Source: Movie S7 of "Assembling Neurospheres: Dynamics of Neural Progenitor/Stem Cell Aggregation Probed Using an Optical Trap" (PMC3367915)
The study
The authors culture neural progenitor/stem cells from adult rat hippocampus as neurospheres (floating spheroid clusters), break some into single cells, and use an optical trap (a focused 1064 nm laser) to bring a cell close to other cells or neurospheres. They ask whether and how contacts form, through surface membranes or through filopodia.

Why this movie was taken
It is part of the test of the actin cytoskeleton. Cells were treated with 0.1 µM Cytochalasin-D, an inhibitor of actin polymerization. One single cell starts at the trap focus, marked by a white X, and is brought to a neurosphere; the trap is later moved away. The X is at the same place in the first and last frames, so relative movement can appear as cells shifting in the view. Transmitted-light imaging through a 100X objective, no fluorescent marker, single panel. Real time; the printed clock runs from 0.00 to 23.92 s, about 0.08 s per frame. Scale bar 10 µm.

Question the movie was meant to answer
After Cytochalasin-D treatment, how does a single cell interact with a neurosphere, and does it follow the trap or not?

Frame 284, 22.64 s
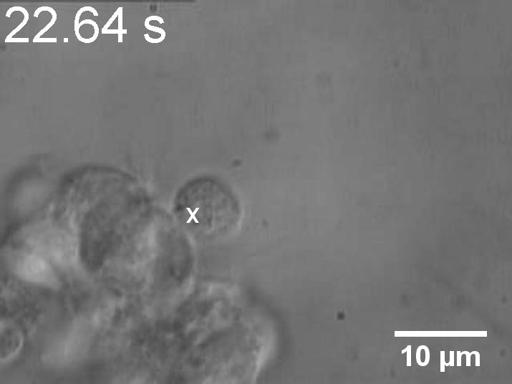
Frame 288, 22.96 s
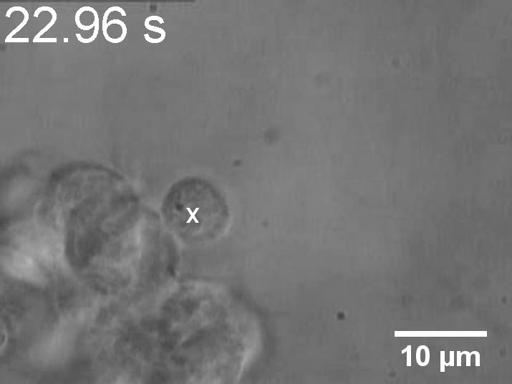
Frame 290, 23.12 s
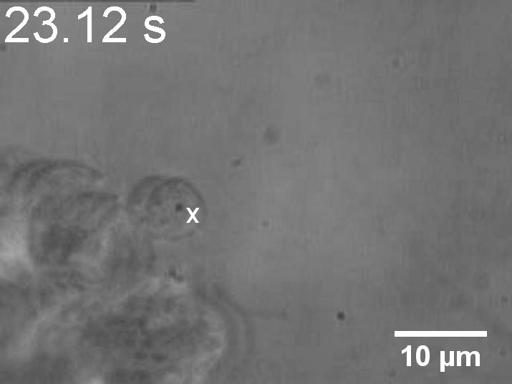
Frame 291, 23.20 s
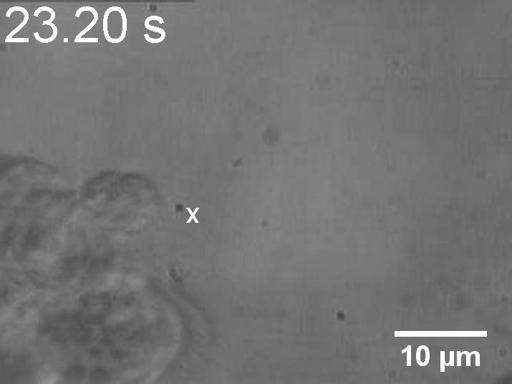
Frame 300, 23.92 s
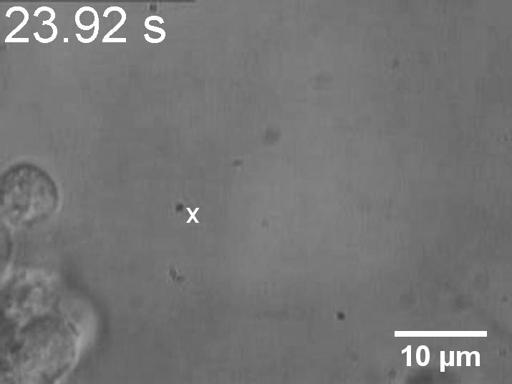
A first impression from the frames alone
After about 11 s of contact, a Cytochalasin-D-treated cell is carried past its trap position and out of the trap. Frames: before contact, stage motion of about 35 µm/s shifted the cell only about 1 µm and the trap kept it. After contact, the cell follows a withdrawal that begins at only a few µm/s. It passes its own pre-contact resting place by 22.96 s, goes beyond the focus by 23.12 s and is wholly outside it by 23.20 s. The movie is thus its own before/after control, and the slow first phase is the informative part because drag was low. Inference: bonds between surface molecules formed within seconds and outlasted the trap without newly built filopodia. In other cells, first cadherin bonds need little cytoskeletal support. This is one event, and the final 60 µm/s motion could have helped the cell escape.

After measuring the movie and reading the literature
Drugged stem cell sticks, pulled from laser trap
After about 11 seconds touching a cell cluster, one stem cell treated with an actin-blocking drug moved off with the cluster and left the laser trap that had been holding it, which is the result the authors themselves report from this movie.

The tests that would settle cause (a trap-power log, slow withdrawal only, adhesion blocking, F-actin in this cell, repeats) cannot be run from these files. What follows concerns one cell: 1 of 1 Cytochalasin-D membrane contacts on film.

A treated progenitor sits in a laser trap while a neurosphere is driven against it, held there and drawn away. The first reader noticed that the cell leaves with the sphere. Tracking confirms it. The cell rests 1.46 µm right of the X. The sphere shoves it at 11.3-11.4 s and pushes it to 2.9 µm. Withdrawal starts at 22.0-22.3 s; the cell recrosses its rest place at 22.72 s, is 1.06 µm past it at 22.96 s, 1.85 µm at 23.04 s and 5.2 µm at 23.12 s, and ends about 21 µm away. Over 101 px of shared travel it slips up to 0.78 µm on the progenitor and is 0.14 µm off at the end, while the sphere's own lobes vary by 0.33 µm.

The other movies say how to read this. In S6 an EGTA cell pushed about 10 µm off its place moves back beside its partner, then stops at the trap while the partner goes on. Returning together is therefore no proof of adhesion, and most of the slow phase that the reader valued is uninformative. Only overshoot counts. The best match in speed is 36 µm/s after contact, with 5.2 µm of overshoot, against at most 1.6 µm at 37-42 µm/s before contact. In S8 a treated cell at a filopodium shifts at most 0.5 µm at about 26-30 µm/s. In S4 an untreated cell is carried off with its sphere.

Some measurements speak against a tidy reading. The overshoot at 22.96 s does not exceed the pre-contact excursion, the next frame barely does, the later ones are blurred, and 55 µm/s has no matched control. Estimated drag of 2-4 pN is below the published 6-18 pN escape forces, but the power used here is unknown.

Adhesion at the touching surfaces remains the best explanation (about 0.9). The bonds involved, and whether they need actin, are untested: the paper's own staining shows filaments in a treated cell body, and fine projections lie near the contact.

The event is not new. Figure 13A, the text and the caption report it with the same conclusion, the Methods define adhesion by it, and Figure 14 generalises it. The one discrepancy is contact time: about 5 s in the caption, about 11 s measured.

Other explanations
1. Elastic return by the trap, no adhesion. Accounts for motion to frame 285 and is seen in S6: an EGTA cell pushed about 8.5-10 µm off moves back beside its partner, then stops at its rest place while the partner leaves. Cannot take a cell past rest and X. Probability 0.02 for the whole event.
2. Drag from fast stage motion alone. Against: matched speeds before contact and about 26-30 µm/s in S8 ejected no cell. For: the clear exit is at 36-55 µm/s, and 55 µm/s has no matched control. Probability 0.03 as sole cause.
3. Trap off or weakened at about 22.3 s. No log; the beam is not visible. The cell's slip toward the focus side might mean the trap still pulled, but sphere rotation gives the same sign. A free cell could also drift with the medium. Probability 0.04.
4. A surviving filopodium or tether contributes to the hold. Surfaces look joined, but hair-like projections lie nearby; transmitted light cannot exclude it. The authors say the visible filopodium did not adhere. Probability 0.1, overlapping with the main explanation.
5. Tracking or splice artefact: excluded by checks. Probability below 0.01.

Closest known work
PMC3367915 (opened): same event, same movie, same conclusion. Left as new: only the tracking numbers and the correction of contact time (about 11 s against about 5 s in the caption). PMC2172605 (recalled for cadherin doublet forces with actin drugs): tried, not in the open collection, so no claim rests on it. PMC6147572 (not opened, abstract opening only): AFM of breast cancer cells on endothelium, 0.5-300 s contact; contact time is the shared variable, cells and method differ. PMC6073489 (not opened, abstract opening only): optical-tweezers assay of early adhesion of lymphoma cells; similar assay, different cells. Searches gave no other Cyt-D neurosphere trap study.

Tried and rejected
Early trackers locked onto fixed dirt and X; discarded and redone with masks. My earlier figure of a 0.2-0.4 µm lag used x only; the vector gives up to 0.78 µm. The S7 progenitor track after frame 291 and the lower-lobe y-track before frame 144 are unusable (view border). In S8 the long-range offset changes abruptly between frames 228 and 240 because a tracker slipped, so only frames 240-320 are used. The automatic X location failed in S4, so its position against X is by eye. Rejected: the reader's claim that the slow phase is the informative part. Not opened: S1-S3, S5, S9, S10 (untreated cells or fixed stains).

